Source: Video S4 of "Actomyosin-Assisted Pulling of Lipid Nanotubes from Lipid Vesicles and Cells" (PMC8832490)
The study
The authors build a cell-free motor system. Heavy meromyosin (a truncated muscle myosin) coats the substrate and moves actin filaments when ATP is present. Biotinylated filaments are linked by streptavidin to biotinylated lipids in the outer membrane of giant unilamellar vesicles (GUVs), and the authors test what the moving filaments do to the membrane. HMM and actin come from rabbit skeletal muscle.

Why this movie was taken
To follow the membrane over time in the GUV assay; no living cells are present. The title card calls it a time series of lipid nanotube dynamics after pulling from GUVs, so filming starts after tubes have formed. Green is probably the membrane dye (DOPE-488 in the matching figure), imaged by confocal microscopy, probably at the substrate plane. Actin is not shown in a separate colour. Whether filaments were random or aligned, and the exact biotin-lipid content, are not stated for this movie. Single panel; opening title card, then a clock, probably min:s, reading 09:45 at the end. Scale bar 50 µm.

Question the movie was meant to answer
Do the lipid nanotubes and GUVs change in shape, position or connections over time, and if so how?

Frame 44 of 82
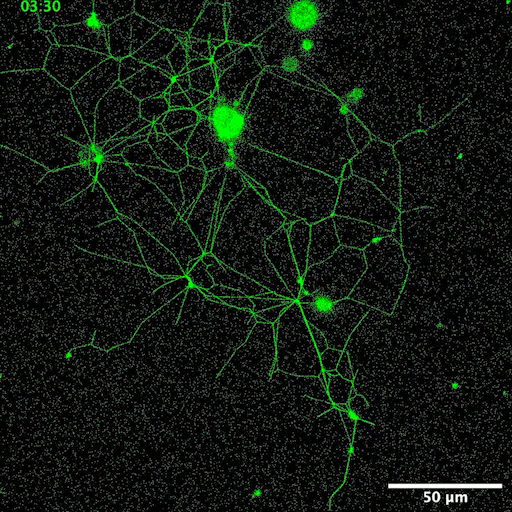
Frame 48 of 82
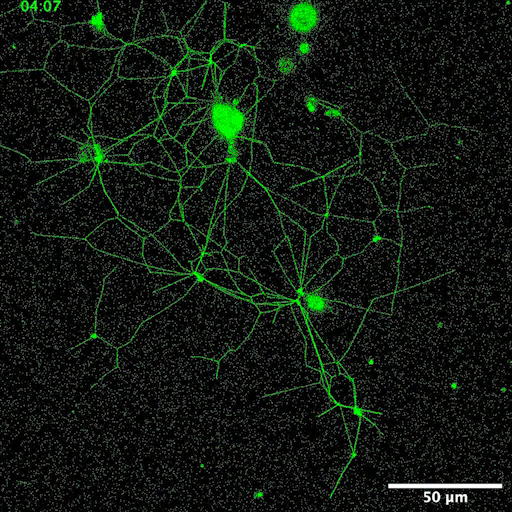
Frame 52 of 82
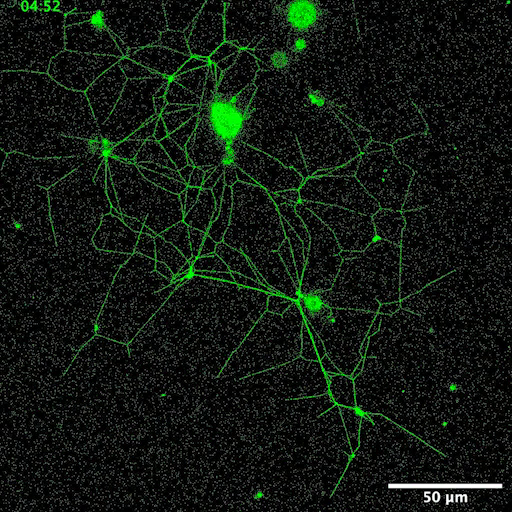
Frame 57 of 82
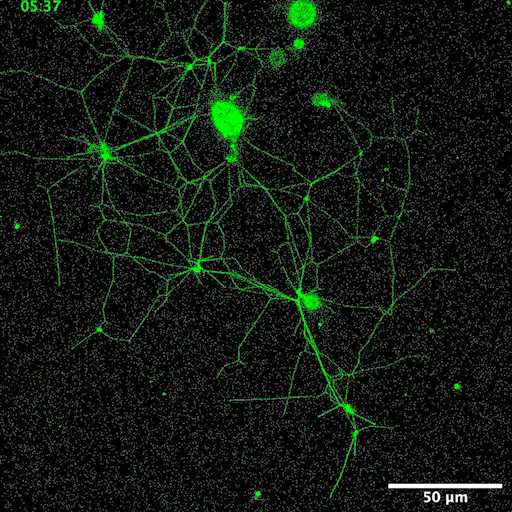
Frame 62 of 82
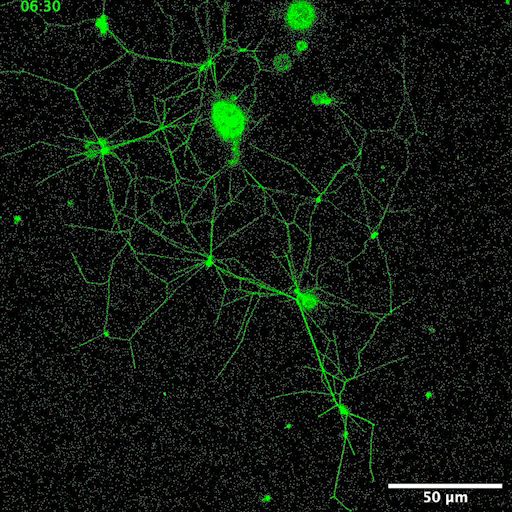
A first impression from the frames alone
Many-spoked membrane asters form where a fluid tube web would be expected to keep three-way junctions. Seen: the lower-left region starts as two or more linked junctions about 10 µm apart. It condenses into one bright node by about 06:15–06:30. From then to 09:45 roughly ten thin tubes radiate from that node. The central hub is similarly many-armed. Known: connected fluid tubes that can slide freely should relax to three-way junctions near 120°, because these minimise total length. Inference: something holds the spokes at one point. Candidates are a small lipid reservoir, an actin–streptavidin knot that gathers tubes, or tubes that only overlap without sharing membrane. An actin knot would mean the filaments organise membrane into asters as well as pulling tubes.

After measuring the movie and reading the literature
Lipid tube web gathers into many-armed bright hub
In one film of a cell-free web of fatty tubes pulled by muscle motors, neighbouring junctions merged into one bright spot from which about nine tubes spread for over three minutes; the spot looks wider than meeting tubes alone would give, so it may be a small vesicle with many tubes attached, but this was not tested directly.

What holds the arms together was not tested: the movie has no actin colour, lumen dye or depth. What is seen is one merging event at one node in one movie.

At 03:30 a bright double knot and a second junction some 15 µm away are distinct. Between about 04:50 and 06:15 the second is drawn into the first, and the merged node creeps on. From 06:30 to the end, over three minutes, peak counting gives 7.9 to 10.0 spokes depending on ring size; empty places gave none in 38 of 39 counts, ordinary junctions two to four. Neighbouring spokes can be only 14-22° apart. Against the first reader, the knot already had seven to nine arms, so merging made the star compact but hardly added arms.

Bare fluid tubes meeting at a point should split into three-way junctions (PMC10339789). Tubes leaving a small vesicle need not, since each has its own neck. I compared the node's brightness profile with spokes converging over a blurred area and with spokes plus a round body. After merging, the body fits better in 19 of 21 frames, with a width of about 4 µm; before merging only in 8 of 16. Ordinary junctions gave 0 of 5 and a free vesicle 1 of 1. Of two other hubs, the lower gave 21 of 21 and the top only 11 of 21. The extra brightness is small (median ratio 1.12) and the centre is clipped, so a tight cluster of ordinary junctions remains possible. And since the early knot had many arms without needing a body, a body is not shown to be the cause.

The paper offers independent clues. SI Fig S7 shows vesicle-interior dye at nodes of a similar web, and SI Fig S6a shows the same many-spoked hubs. The STED images show only single Y-junctions. In this movie a vesicle also moves up against the central hub. I favour a small vesicle or swelling with many necks at this node, about 60%. An actin-streptavidin knot is neither required nor excluded.

The other two movies opened show no comparable web. The text says only 'further remodeling' and counts branches, not arms. The nearest opened work reports tension-driven bulges at three-way junctions (PMC11900186). What is left as new is a single time course of junctions gathering into a roughly nine-armed hub: real, modest, and probably an ordinary vesicle-type node. Imaging actin and lumen dye at a hub would decide.

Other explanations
A. Several ordinary three-way junctions crowded within about 2 µm by opposing motors: about 20%. For: the early knot is two spots; before merging the body model wins only 8 of 16 frames; the top hub is undecided, 11 of 21; detected branch points fall from 121 at frame 44 to 78 at frame 80, partly through fading; the paper's STED junctions are plain Y-junctions. Against: 19 of 21 late frames fit a body better. Not excluded at 0.44 µm/px.
B. Actin-streptavidin knot gathering the tubes, as main cause: about 12%; may coexist with a vesicle. For: biotinylated filaments and 90 nM streptavidin are present; actin coats GUV membrane even without biotin at 5 mM Mg (SI Fig S5); close spokes stay apart. Against: nothing here requires it; the node moves about 20 µm, so it is not fixed to the glass. Test not possible: no actin colour.
C. Tubes only overlapping without shared membrane: about 5%. Against: node and spokes move together and the core exceeds overlap at 3 px radius in 20 of 21 late frames. Likely for some outer X-crossings.
D. Display clipping alone: about 3%. Clipping is real, but the models include it, and spokes are counted outside the clipped zone.
Tension-driven bulging (PMC11900186) is a route to the favoured explanation rather than a rival; tension was not measured.

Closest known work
Nearest: PMC11900186 (passages opened): micron-size bulges form preferentially at three-way tube junctions when tension rises, in cells and in tubes pulled from vesicles. Same: vesicle-like body at a tube junction. Differs: three arms, no motors, no merging of junctions.
PMC8832490 (source, opened): same assay; pictures hubs, does not analyse them.
PMC10339789 (passages opened): a four-way fluid junction lowers its length by splitting into two three-way junctions. The reader's expectation, for bare tubes.
PMC8355327 (passages opened): endoplasmic reticulum junctions with 2, 3 or 4 tubules, 9% four-way; overlap and fusion not distinguishable.
PMC1305367 (Cuvelier 2005, coalescence of tethers): tried, not in the open collection; not used.
PMC3211838, PMC3879231, PMC4557341: search openings only; vesicle-nanotube junctions and networks, kinesin-pulled tubes.
Left as new: a time course of junctions merging into one roughly nine-armed hub in a motor-driven web, n = 1 event. Ten searches of the open collection found no such time course; closed literature on lipid nanotube networks was not searched.

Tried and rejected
Core brightness against an annulus: ratios 0.61-1.19, could not separate overlap from an extra body. Radial profile against point convergence: excess 1.00-1.15, suggestive only; replaced by the three-model test. One isolated vesicle control gave a meaningless negative ratio and was dropped. Skeleton junction-degree count scored the hubs as about four arms because its rings lay inside the merged core; it failed on a case visible by eye and was not used. Central-hub spoke counts rejected: the tracker sat on the adjacent vesicle. Rejected claims: that merging creates the many arms (7-9 before), and that all hubs contain a body (top hub 11 of 21).

